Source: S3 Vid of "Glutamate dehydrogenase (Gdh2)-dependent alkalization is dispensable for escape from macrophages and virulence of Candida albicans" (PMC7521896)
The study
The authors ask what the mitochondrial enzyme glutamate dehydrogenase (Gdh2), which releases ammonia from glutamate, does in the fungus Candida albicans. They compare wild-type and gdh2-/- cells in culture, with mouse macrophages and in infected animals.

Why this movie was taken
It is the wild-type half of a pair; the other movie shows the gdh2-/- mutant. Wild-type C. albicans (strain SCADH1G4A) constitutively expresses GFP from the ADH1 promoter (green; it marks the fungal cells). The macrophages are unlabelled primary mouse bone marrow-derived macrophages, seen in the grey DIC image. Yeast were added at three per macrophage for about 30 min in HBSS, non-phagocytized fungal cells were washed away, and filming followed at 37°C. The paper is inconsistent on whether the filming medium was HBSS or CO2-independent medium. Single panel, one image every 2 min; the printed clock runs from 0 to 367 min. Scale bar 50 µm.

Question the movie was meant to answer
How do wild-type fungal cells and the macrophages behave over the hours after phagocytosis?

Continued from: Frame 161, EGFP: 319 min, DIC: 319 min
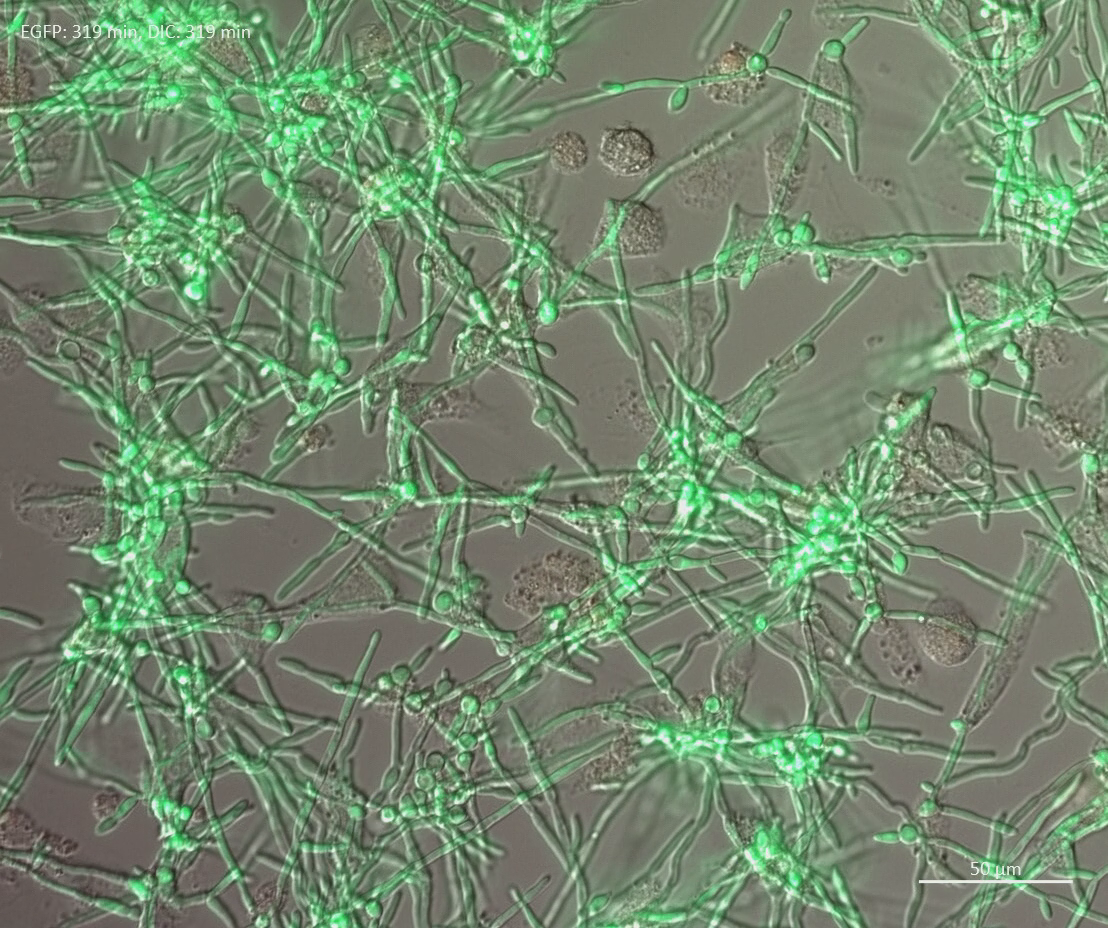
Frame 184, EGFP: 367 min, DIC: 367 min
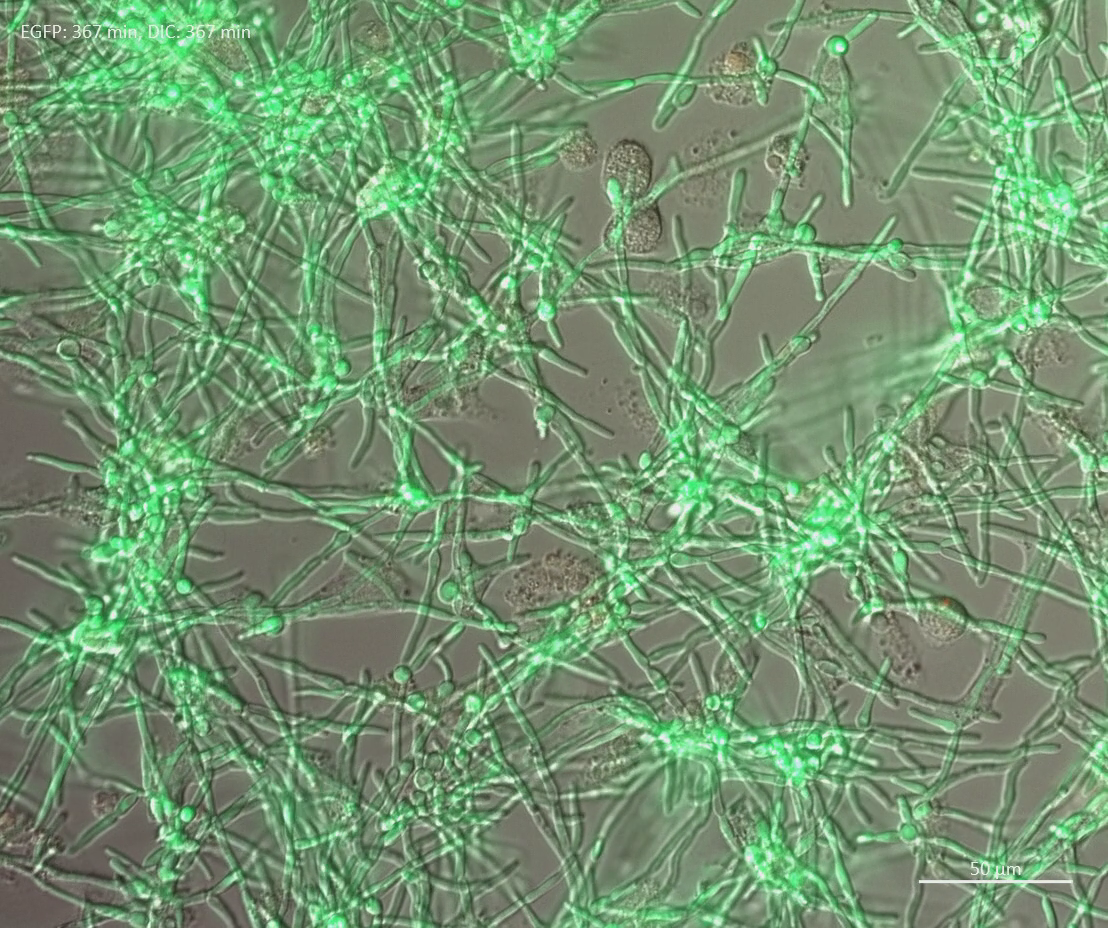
The fungi end the movie as a branched, interconnected mat, while the few surviving macrophages can still move but no longer contain it. An oval bud on one long hypha lengthened into a filament, so at least some of these buds are hyphal branches rather than yeast. New side filaments also stand out along another long strand. The hypha crossing a rounded macrophage gained about 12 µm, near 15 µm per hour, so tip growth continues.

Host fates differ. A macrophage that had been a thin, film-like sleeve along a hypha contracted into a rounded body by about 327 min and is now strongly vacuolated, so some hosts that look like lysed films may still contract, or swell and round up as they die. Several spread cells beside dense clusters persist only as granular films threaded by hyphae. One rounded macrophage still touched its neighbour briefly at about 343 min, then extended onto the former lemon-shaped macrophage, so it is probably alive.

Wild-type cells thus escape and overgrow many of these macrophages within six hours. Whether Gdh2 contributes requires the mutant movie.

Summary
Macrophages take yeast into phagosomes, and *C. albicans* answers with polarized hyphal growth, which stretches the host and lets the fungus escape. At 0 min the fungi were mostly round yeast, unevenly shared among hosts, and some already carried germ tubes. By 46 min hyphae projected past several hosts, and by 92 min this was common. From 92 to 183 min smooth outlines around bundled hyphae gave way, many hosts thinned to granular remnants, and hyphae linked separate infections. Most free tips advanced at roughly 15-20 µm per hour, sometimes faster; a few slowed and swelled for a time. Macrophages without visible fungi crawled onto hyphae, dragged whole clusters and took up yeast from one another, but did not stop growth. Branching was clear by 273 min, and by 367 min GFP-marked fungus, including out-of-focus filaments, covered roughly half of the field, with few macrophages still compact. Phagosomal pH, ammonia and amino acid use were not measured, so the metabolic cause of this growth remains outside the movie.

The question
The movie answers the descriptive question clearly for growth and partly for host fate. Wild-type cells filament within macrophages, project beyond them and overgrow the culture (0, 92, 183 and 367 min). Macrophages remain active, moving onto hyphae and sometimes holding them for a time, but most eventually collapse or disappear beneath the mat (183 to 367 min). Death is inferred from shape, because no viability marker was used, and one film-like host rounded up again at about 327 min, so thinning does not prove lysis. Late growth is largely extracellular, so not all of the mat reflects escape. In the companion movie gdh2-/- cells also form hyphae that leave macrophages by 46 to 92 min and build a network by 367 min, so Gdh2 is not strictly required for escape here; a smaller contribution cannot be judged from two fields with different fungal burdens and labels.

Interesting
1. Breakout and host collapse are separable. One packed host lost its outline between 40 and 42 min while only a short hyphal tip showed, whereas a lemon-shaped macrophage stayed compact for hours with a hypha from a neighbouring infection running through or across it. This could mean early pyroptosis in one and membrane sealing, or mere crossing, in the other. In other work candidalysin and gasdermin D promote escape from macrophages (PMC8602704). The shapes are clear, the mechanisms uncertain. Test with propidium iodide, a membrane dye and gasdermin D-deficient macrophages.

2. Macrophages without visible fungi collapsed after contacting hyphae, at about 92, 108 and 217 min. Candidalysin, the hyphal toxin, mechanical penetration or failed engulfment could be responsible. I am moderately sure of the association, though hidden fungi are possible. Test with z-stacks, a death dye and *ece1* mutants, which lack the toxin.

3. Individual fungal cells brighten in GFP as growth proceeds; one isolated mother cell roughly doubled between 137 and 367 min after background subtraction. GFP accumulation, changed ADH1 promoter activity or cytosolic pH could explain this. Confidence is low to moderate, because focus and display scaling also matter. Test with fixed-exposure single-cell measurements, a second promoter and a pH-insensitive reporter.

